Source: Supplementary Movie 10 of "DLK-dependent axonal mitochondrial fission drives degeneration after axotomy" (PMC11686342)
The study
The authors cut single axons of human iPSC-derived glutamatergic neurons (i3Neurons) with a two-photon laser, film the part of the axon still joined to the cell body, and test what the kinase DLK (dual leucine zipper kinase, MAP3K12) does in the response to injury.

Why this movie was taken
It is a close-up made to follow DLK and mitochondria together in a laser-cut axon. Green is DLK tagged with GFP; magenta is mitochondria labelled with mitoRFP. It is a single two-colour panel, with no untreated or mutant comparison. The neurons' genotype is not stated for this movie, and no drug treatment is mentioned. The printed clock runs from 00:00 to 00:33 s over 12 frames, about 3 s apart; whether time zero is exactly the moment of the cut is not stated, nor is the direction of the cut site or the cell body. Scale bar 10 µm.

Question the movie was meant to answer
After axotomy, where is DLK-GFP relative to the mitochondria, and does the position or shape of either change over time?

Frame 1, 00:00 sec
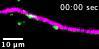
The axon is a thin microtubule-filled cable, along which motors carry organelles and signals between the cell body and the distal arbor. Its mitochondria supply ATP and buffer calcium, and healthy ones can travel, pause, fuse or divide. DLK is a stress-sensing MAP3K. In other neurons, palmitoylation attaches it to motile vesicles, and injury makes it activate MKK4/7 and JNK, whose signal travels back to the nucleus to drive c-Jun-dependent regeneration or death programs. Cutting the axon lets in calcium and disrupts the cytoskeleton, so the movie asks whether DLK and mitochondria are together in the stump, and whether either moves or reshapes within half a minute.

At the first time point, mitochondria form an almost unbroken train along roughly 50 µm of axon, with no clear fragmentation into beads. They could be elongated organelles or several packed end to end, which this resolution cannot separate. DLK-GFP is instead concentrated in discrete puncta: one overlaps the mitochondrial signal, and another, about 13 µm along, sits against its flank. That suggests clustering on vesicles or aggregates near mitochondria rather than a coat over them, though in so narrow an axon proximity need not mean binding. A few puncta lie off this axon, probably in neighbouring neurites or debris.

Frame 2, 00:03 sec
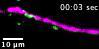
The mitochondrial train is starting to break into separate segments, while DLK stretches at one of the places where it thins. Near one end of the visible axon, mitochondrial signal has gathered into a shorter, thicker, brighter piece with a blunt end, leaving a narrow gap of about 2 µm before a faint remnant. The signal also thins beside the first DLK punctum, which now lies along that narrowing between two mitochondrial segments.

The continuous train may have parted within view, with the facing ends drawing back by a few micrometres in 3 s, or an end may have come in from beyond it. The thickening suggests shortening or bunching, perhaps as calcium entry or lost cytoskeletal tension acts on the mitochondria. True fission is possible, but neighbours simply sliding apart, or a change of focus, could look the same.

The first DLK cluster lengthens from about 5 to 6.5 µm, mainly at its outer end, which moves its centre by about 1 µm. The second DLK punctum dims by about a third and stays at the flank, now a little more clearly separated from the mitochondria; an off-axis punctum dims too, so this is probably focus and not loss of DLK. The off-axis puncta barely shift, so field drift does not explain the mitochondrial change. DLK at a narrowing does not show that it causes it.

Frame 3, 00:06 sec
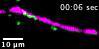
The mitochondria are separating further into distinct, thicker pieces, now along the whole visible axon, while DLK occupies one of the narrowings. The large terminal mitochondrial mass becomes more wedge-shaped, with its outer end drawn in by about 1 µm. A second break opens near the opposite end, leaving a blunt segment about 6–7 µm long. Shortening at both ends, and bunching just beyond the first DLK cluster, fits local contraction or rounding better than the whole train sliding one way, though fission remains unproven. The fine cross-striping on one segment is probably an image artefact, not fragmentation.

The first DLK cluster lengthens only a little more, from about 6.5 to 7–8 µm, but its inner part brightens, so it becomes a more even, beaded streak touching mitochondria at both ends. Its centre does not move. DLK vesicles may be spreading along the microtubules, or a cluster may be pulled out. The second DLK punctum looks two-lobed but stays in place.

The "faint remnant" beyond the first gap is now bright and round-tipped, so it is more likely a neighbouring mitochondrion.

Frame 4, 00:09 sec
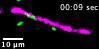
The mitochondria keep drawing together from both ends of the visible axon, but the end segment travels rather than shrinks: it moves about 2.5–3 µm inward and stays roughly 6–7 µm long. The neighbouring segment's facing end also draws back, into a thicker, blunt tip, and a thin thread of mitochondrial signal now spans the gap. The break noted at 00:06 was therefore probably not complete fission; a stretched tubule or two closely apposed organelles would fit. At nearly 1 µm/s, the shift is compatible with motor transport, but the opposite terminal mass also moves inward slightly and becomes more bulbous, so local axonal contraction remains plausible.

The first DLK-GFP cluster shortens to about 5–6 µm, so its earlier lengthening was not steady spreading. It still occupies the mitochondrial narrowing, overlapping the tapered tail on one side. The second DLK punctum is compact and stationary while the nearby mitochondria rearrange, which argues against firm attachment to the moving organelles.

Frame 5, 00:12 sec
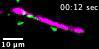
The mitochondria are still compacting, and they now begin to part beside the first DLK-GFP cluster. The signal between the bulbous mass and the long row falls to about a quarter of its neighbours over roughly 1.5 µm at the cluster's inner side, where only a faint DLK tail still crosses it. The weak point lies further inward than the thinning first seen at 00:03, so it has shifted along with the mitochondria. It is not fully dark, so a thin link may remain and fission is not shown.

The fastest movement is at the free end of the row: the end segment's outer tip advances another 3.5 µm or so inward, slightly faster than before. The neighbouring segment's tip also retreats, by about 1–1.5 µm, but the end segment gains on it, and the thread gives way to a broader, dim bridge. That fits mitochondria that stay linked or closely apposed there. Motor transport, recoil of a tethered tubule and local axonal contraction all remain possible.

The DLK cluster re-extends to roughly 8 µm and looks tripartite: one part overlaps the inner end of the mass, the brightest part sits in the narrowing, and the faint beaded tail reaches the row. DLK is probably on several small carriers that redistribute over seconds. The second DLK punctum lengthens toward the axon without clearly moving; an off-axis punctum has also varied in shape, so this may be flicker.

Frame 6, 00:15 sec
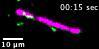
The mitochondria keep compacting from both ends, while the break beside the first DLK-GFP cluster persists. The row now spans about 33 µm, down from roughly 38 µm at 00:12. The bulbous mass draws its outer end in by about 2 µm and rounds up, and mitochondrial signal fills the stretch alongside DLK. A dim gap of about 1–2 µm, still at roughly a quarter of its neighbours' brightness, remains just inward of the cluster. At the opposite end, the segment's tip advances about 2 µm, slower than before, and closes on its neighbour until only a shallow waist is left. This could be fusion or simply close packing.

DLK-GFP now overlaps mitochondria along most of its first cluster, mainly because mitochondrial material has moved alongside it: its two brightest parts stay nearly in place, and only the faint beaded tail, which had crossed the gap, is lost. The greater overlap therefore need not mean that DLK was recruited. DLK has gone from sitting in the narrowing to lying at its outer edge.

The two DLK clusters remain about 13–14 µm apart. If both lie in this axon, uniform contraction of the shaft becomes less likely than organelle movement or recoil, although contraction confined to the ends remains possible.

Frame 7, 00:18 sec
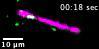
The mitochondrial compaction has slowed sharply. At the end that had been travelling fastest, the tip stops, and the shallow waist between the end segment and its neighbour keeps the same depth, so these two are packed together but show no sign of blending. At the other end, the bulbous mass moves its bright outer edge in by only about 1 µm while its inner part extends along the DLK cluster. It therefore lengthens or shifts inward, which fits a mass being pulled or flowing inward better than steady rounding up. Signal partly returns to the gap just inward of DLK, so the mitochondria there had probably not parted for good.

The first DLK-GFP cluster condenses from about 5–6 to 4 µm, into two bright, adjoining lobes that overlap mitochondrial signal along the lower flank. It loses the part nearest the mass. A pale spot now within the mass could be that DLK displaced outward, but it could equally be bright mitochondrial signal. The main lobes shift by only about 0.5 µm, so the DLK carriers are probably regrouping locally, held near this site while mitochondria move past. The second punctum stays put and apart from the mitochondria.

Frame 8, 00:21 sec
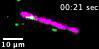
The mitochondria are now closing up almost entirely from one side. The bulbous mass draws its outer end in by about another 1 µm, while its inner part extends alongside the first DLK-GFP cluster and mitochondrial signal largely fills the narrowing beyond it, joining mass and row again. A break that opens and then refills within seconds fits organelles touching end to end, or a constriction that did not go to completion. At the opposite end, the tip stays nearly still and the waist beside its neighbour broadens without deepening, so these two still look packed together, and not clearly fused. Such unequal behaviour suggests local pulling, recoil or transport, and fits poorly with even contraction of the axon.

The first DLK cluster remains about 4–5 µm long, and its bright core hardly moves along the axon while the mass slides inward. Its outer lobe flattens along the mass's flank, so the contact again probably comes from mitochondria sliding past DLK carriers held locally. The pale spot seen in the mass at 00:18 is gone, leaving little support for outward displacement of DLK. The second punctum stays in place, apart from the mitochondria.

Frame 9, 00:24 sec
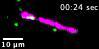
The mitochondrial row is still shortening, but only slowly: both outer tips move inward by roughly 0.5–1 µm. The larger change is within the row. The narrowing inward of the first DLK-GFP cluster, largely filled at 00:21, is again a dim gap of about 1.5–2 µm facing a blunt mitochondrial end, about as deep as at 00:12–00:15. Thin material there has probably retracted or left focus. In other cut axons, constrictions that recover within seconds have been scored as attempted fission [PMC8209475], and a site that repeatedly thins fits that, but two organelles parting and touching would look the same.

At the opposite end, the waist lies about 2 µm further inward and is no shallower, as the neighbour's thick part draws back and the end segment lengthens. The boundary between them has shifted, not vanished.

The first DLK cluster's bright part stays about 4 µm long and shifts inward by only about 0.5 µm. It lies at the mass's inner end, bordering the gap, where DLK and mitochondria strongly overlap, but proximity still does not show binding. The second punctum rounds up in place, mostly apart from the mitochondria.

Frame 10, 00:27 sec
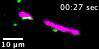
The mitochondria have stopped compacting and now pull apart beside the first DLK-GFP cluster. The bulbous mass moves back outward by about 1 µm, and the facing mitochondrion draws its tip back by roughly 3 µm, so the gap widens from about 1.5–2 to about 6 µm, and its signal falls to background. The opposite end also moves outward by about 0.5–1 µm. This reversal argues against simple one-way contraction and suggests mitochondria pulled in opposite directions, by motors or by release of tension. Loss of signal to background with clear separation is how completed fission was scored in other cut axons [PMC8209475]. It would also result if two touching organelles parted, so this movie cannot say whether one mitochondrion divided.

The first DLK cluster stretches to about 5–6 µm along the mass's flank, and its centre shifts outward by about 1.5–2 µm, slightly more than the mass's outer edge. This is the first hint of coupled movement, though DLK redistribution along the flank could look similar. DLK lies alongside the mass more than throughout it, and none bridges the gap. The second punctum elongates in place, now partly touching the row, which still carries its waist.

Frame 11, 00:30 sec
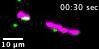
The mitochondria keep separating beside the first DLK-GFP cluster, and DLK now shifts with one of them. The bulbous mass moves outward by about 1 µm with its length nearly unchanged, while the facing mitochondrion's tip draws back by about 1 µm, so the empty gap widens from about 6 to 8 µm. The row's far tip stays still, which suggests that its mitochondria are shortening or bunching rather than sliding as a unit. The waist along the row remains, with little change in depth since 00:15; a lasting waist fits two organelles end to end, or a stable constriction, and does not show fission.

The DLK cluster condenses from 5–6 to about 4 µm, and its centre shifts outward by roughly 1 µm, matching the mass. An off-axis punctum barely moves, so drift is unlikely. This second interval of shared movement strengthens the case for a tether or common transport, although DLK earlier stayed put as mitochondria slid past. DLK still lies along the inner flank, partly outside the mitochondrial signal. The second punctum becomes compact again in place, still touching the edge of the row.

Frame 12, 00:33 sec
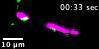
The mitochondrial separation slows sharply, and the evidence that DLK travels with the bulbous mass becomes weaker. The mass and the first DLK-GFP cluster both shift outward by about 0.5 µm, but one off-axis punctum moves about 1 µm the same way and dims. The second DLK punctum also smears about 0.5–1 µm that way, and now overlaps the mitochondrial row over most of its area. Slight drift or refocusing could therefore explain this interval's shared movement, although the facing mitochondrial row barely shifts along its length. Its inner tip has nearly stopped retreating, leaving a gap of about 8 µm, and the waist near its far end persists.

Over 33 s, a nearly continuous train has become two separate mitochondrial groups spanning about 32 µm. DLK stays in discrete clusters, one persistently touching mitochondria beside the site where the gap opened. That fits local association, perhaps through a tether or shared microtubules. The break is fission-like, since a narrowing that came and went ended in full separation, but membrane division, DLK binding and a DLK-driven change are not shown.

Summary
An axon's mitochondria and signalling carriers share narrow microtubule tracks, and cutting can change calcium, tension and transport there. DLK is a stress kinase, carried on vesicles in other neurons [PMC11968826], that starts the JNK injury response. At 00:00, mitochondria formed a nearly continuous train through the roughly 49 µm in view, with DLK-GFP in discrete puncta on or beside it. By 00:03–00:09, the train had drawn in from both ends and segmented, with one end segment moving at about 1 µm/s. The row compacted to about 33 µm by 00:15 and 29 µm by 00:24, with unequal movement at its ends. Beside the first DLK cluster, mitochondrial signal thinned from 00:03, dropped to a dim gap at 00:12–00:15, refilled by 00:21 and reopened at 00:24. From 00:27 the gap was empty, and it widened to about 8 µm. The DLK cluster stretched and condensed repeatedly. It stayed nearly fixed while mitochondria slid past, then shifted outward with the bulbous mass. The second punctum stayed nearly in place. Motors, elastic recoil or local contraction could explain these movements.

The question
Partly answered. DLK-GFP is punctate and lies at mitochondrial flanks or in gaps, rather than coating mitochondria. The first cluster touches or overlaps mitochondria throughout: it sits in the narrowing at 00:03–00:12, and at its outer edge from 00:15. The second flanks them at 00:00, is mostly separate from 00:03 to 00:24, and touches them again from 00:27. Both components change: mitochondria shorten, thicken and part into two groups, while the first DLK cluster varies from about 4 to 8 µm long. The frames from 00:24 to 00:33 suggest shared movement, but drift or refocusing weakens the last interval. The separation meets an image-based criterion for completed fission used in other cut axons [PMC8209475], yet touching organelles that part would meet it too. Binding, membrane division, DLK activity and an effect of injury are not shown, because the movie has one axon, low resolution and no uncut control.

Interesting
1. The large gap opened at the inner edge of the first DLK cluster, where the train thinned, parted, refilled and parted again. DLK may mark a contact or division site, or simply occupy free space. Low confidence: one site. Test with a DRP1 marker, a matrix photoactivation assay for continuity, and DLK loss or kinase inhibition.

2. Visible mitochondrial length roughly halved, from at least 49 µm to about 24 µm, but without beading into many fragments. In a companion movie of a cut axon from this study (Supplementary Movie 1), long mitochondria become rows of short, rounded pieces within about 10–15 s, mostly in place. Shortening or bunching with little division therefore dominates here, perhaps driven by calcium or lost tension. Moderate confidence in the shortening, low in its cause, since total signal also fell by about a third as material left view or focus. Test with volumetric imaging, a calcium sensor, a membrane or microtubule marker, and uncut axons.

3. The first DLK cluster switched from holding still to apparently moving with a mitochondrion, while the second stayed put. DLK carriers may tether reversibly. Low confidence. Test with faster super-resolution tracking of many puncta, a palmitoylation-deficient DLK and a vesicle marker.

